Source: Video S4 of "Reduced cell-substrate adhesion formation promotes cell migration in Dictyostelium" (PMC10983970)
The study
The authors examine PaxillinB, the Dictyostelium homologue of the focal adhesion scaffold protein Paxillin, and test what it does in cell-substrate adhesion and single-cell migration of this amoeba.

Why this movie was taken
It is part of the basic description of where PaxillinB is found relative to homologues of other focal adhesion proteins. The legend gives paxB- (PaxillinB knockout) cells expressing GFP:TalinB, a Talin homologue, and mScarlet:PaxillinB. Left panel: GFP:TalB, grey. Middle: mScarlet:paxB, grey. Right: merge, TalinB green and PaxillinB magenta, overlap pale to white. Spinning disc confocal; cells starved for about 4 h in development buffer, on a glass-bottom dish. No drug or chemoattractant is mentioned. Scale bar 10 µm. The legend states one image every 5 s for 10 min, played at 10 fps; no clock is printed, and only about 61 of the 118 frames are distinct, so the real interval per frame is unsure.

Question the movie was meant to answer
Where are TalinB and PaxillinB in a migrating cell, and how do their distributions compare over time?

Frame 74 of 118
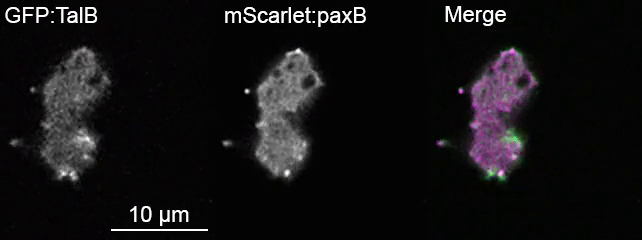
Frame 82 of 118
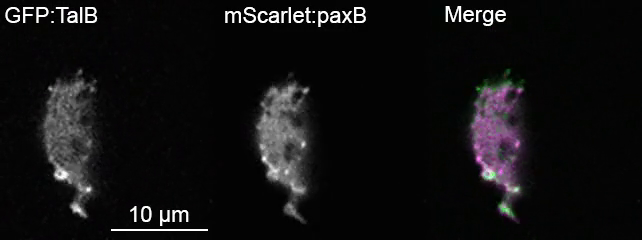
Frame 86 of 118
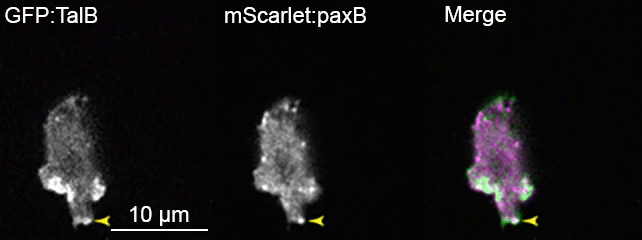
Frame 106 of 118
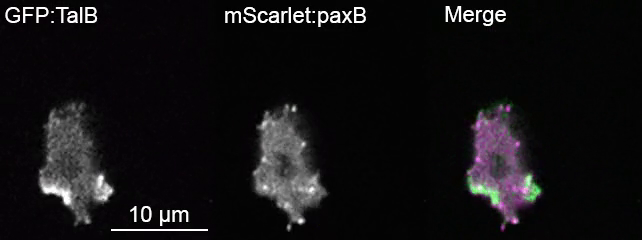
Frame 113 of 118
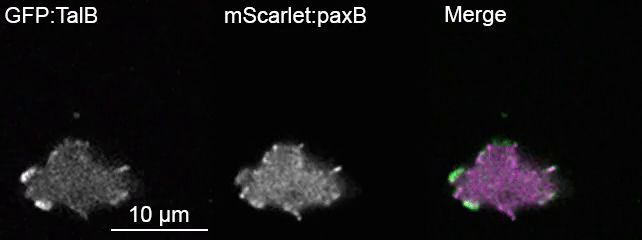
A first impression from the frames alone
PaxillinB spot is born in a TalinB-rich front patch, loses TalinB, and persists in place until the rear arrives. Seen: the PaxillinB punctum appears in the TalinB-rich inner patch of the lobe, keeps its place while TalinB rearranges and falls, and is still there when the rear margin reaches it. Inference: TalinB-rich protrusions may seed sites that mature into TalinB-poor PaxillinB attachments, so the TalinB/PaxillinB ratio would report the age of a site. The order of arrival is not resolved because the channels seem to be captured in sequence.

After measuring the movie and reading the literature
Adhesion spots lose TalinB, some keep PaxillinB
In one filmed crawling amoeba, most PaxillinB attachment spots start rich in TalinB and lose much of it, about 12 of 29 keep most of their PaxillinB meanwhile, and only a few last until the rear of the cell arrives.

A crawling Dictyostelium cell leaves PaxillinB spots fixed while its body moves over them. The first reader saw one arise in a TalinB-rich lobe, lose TalinB, and wait for the rear. That single event is real.

Of 118 frames, 61 are distinct, about 5 s apart by the paper's timed insets. The spot appears between frames 52 and 53, already with both proteins, so which came first is unknown. It stays within about 0.2 µm for some 100 s. TalinB falls from about 2.5 times the cell median to about 1.0, while PaxillinB stays near 1.4 until frame 111 and goes within one or two frames as the rear corner passes. At frames 76-78 TalinB is a discrete spot there, above its neighbours. Cell brightness is steady.

How general is it? Among 29 tracked puncta of this one cell, 24 start TalinB-rich, more so than random newly covered ground; 21 of these lose at least 30% of TalinB; 12 also keep at least 80% of PaxillinB. Only 3 of the 12 last until the cell vacates the site; 6 vanish beneath the cell. The full story therefore holds for the flank spot and a few others. The paper's own lifetimes, mean about 16 s and at most about 50 s, suggest that this spot is not typical, though the method differs.

The proposed meaning is only partly supported. TalinB-rich sites without any PaxillinB spot lose TalinB at a rate I could not distinguish (p=0.11; matched p=0.44). The loss is then most simply the protrusion ceasing to be one, as expected for a protein already known to be confined to the leading edge through actin. Lifeact falls likewise at PaxillinB spots in another movie. One spot gains TalinB with age and another loses and regains it, so the ratio is not an age gauge.

What is seen is birth at TalinB-rich ground, and PaxillinB outlasting TalinB at a subset. Seeding, maturation and load-bearing are untested; one cell carries all the TalinB evidence.

Fig 2E shows this same spot, dimmer in TalinB at its last time point, but reports only co-localization. The follow-up paper links PaxillinB lifetime to VinculinB. I found no TalinB time course in the passages read. I rate it a modest new case of a known kind. Decisive tests: fast simultaneous imaging of many cells with TalinA as a third label, and PaxillinB lifetimes in talB- cells.

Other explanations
1. Position alone: TalinB reports local protrusive actin and PaxillinB spots are bystanders to its loss. About 60%, compatible with the description above. For: no significant difference from control TalinB sites; punctum and neighbour TalinB correlate (0.52), neighbours fall with age (-0.33); TalinB is actin-dependent and leading-edge restricted (PMC6449030); Lifeact falls too. Against: discrete TalinB spot at f76-78; TalinB excess over neighbours falls with age (per-punctum median rho -0.41, p=0.008).
2. Site-intrinsic clock read by the TalinB/PaxillinB ratio. About 10%. For: ratio falls on average. Against: rises, rebounds, control decay; VinculinB/PaxillinB also falls with track age (median rho -0.47) without VinculinB loss.
3. TalinA replaces TalinB. About 10%, untested. For: TalinA at the rear. Against: not imaged.
4. Bleaching, focus, scaling, bleed-through. Under 5%. For: display-scaled, compressed video. Against: steady medians, TalinB-bright patches late.
5. Chain of different spots. Under 5% for f74-111, about 10% for the join f53-74. For: PaxillinB is diffuse at f53-75. Against: constant position.

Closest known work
Nearest: PMC6449030 (opened in part). GFP-TalinB is restricted to leading edge and pseudopodia and excluded from stretched-actin regions; TalinA at the rear. Same: TalinB leaves as a region stops being front. Left as new: following individual PaxillinB puncta, some of which outlast TalinB.
PMC10983970 (source, opened): co-localization; cites that talin knockouts perturb PaxillinB. Differs: no change over time.
PMC12505270 and preprint PMC12340833 (opened, passages): VinculinB+ puncta last longer. Same: composition differs among PaxillinB puncta. Differs: no TalinB imaging found.
PMC4861126 (opened, passages): GFP-TalinB in membrane cups; no paxillin.
PMC12869658 (opened, passages): PaxB in blebbing; no TalinB imaging.
PMC8009661 (search abstract only): early talin and vinculin at mammalian nascent adhesions.
PMC3420178 (TalinA at rear): not available.

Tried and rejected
Rejected: bleaching, rescaling, misregistration, held frames. Withdrawn: my earlier reading that TalinB lingers longer at PaxillinB sites; unmatched medians hinted at it, but the test fails (p=0.11; matched 11 longer, 6 shorter, p=0.44). Rejected as universal: ratio as age gauge. Narrowed: 'persists until the rear arrives' to the flank spot plus 3 of the 12 puncta. Also against: age vs PaxillinB excess is weakly negative when pooled (rho -0.13, p=0.006) and per punctum -0.28 (p=0.058), so PaxillinB retention is not perfect. Media-5 shows a falling ratio with no partner loss. Not resolvable: order of arrival at 5 s. Weakness: media-1 and media-5 tracks were not hand-curated.

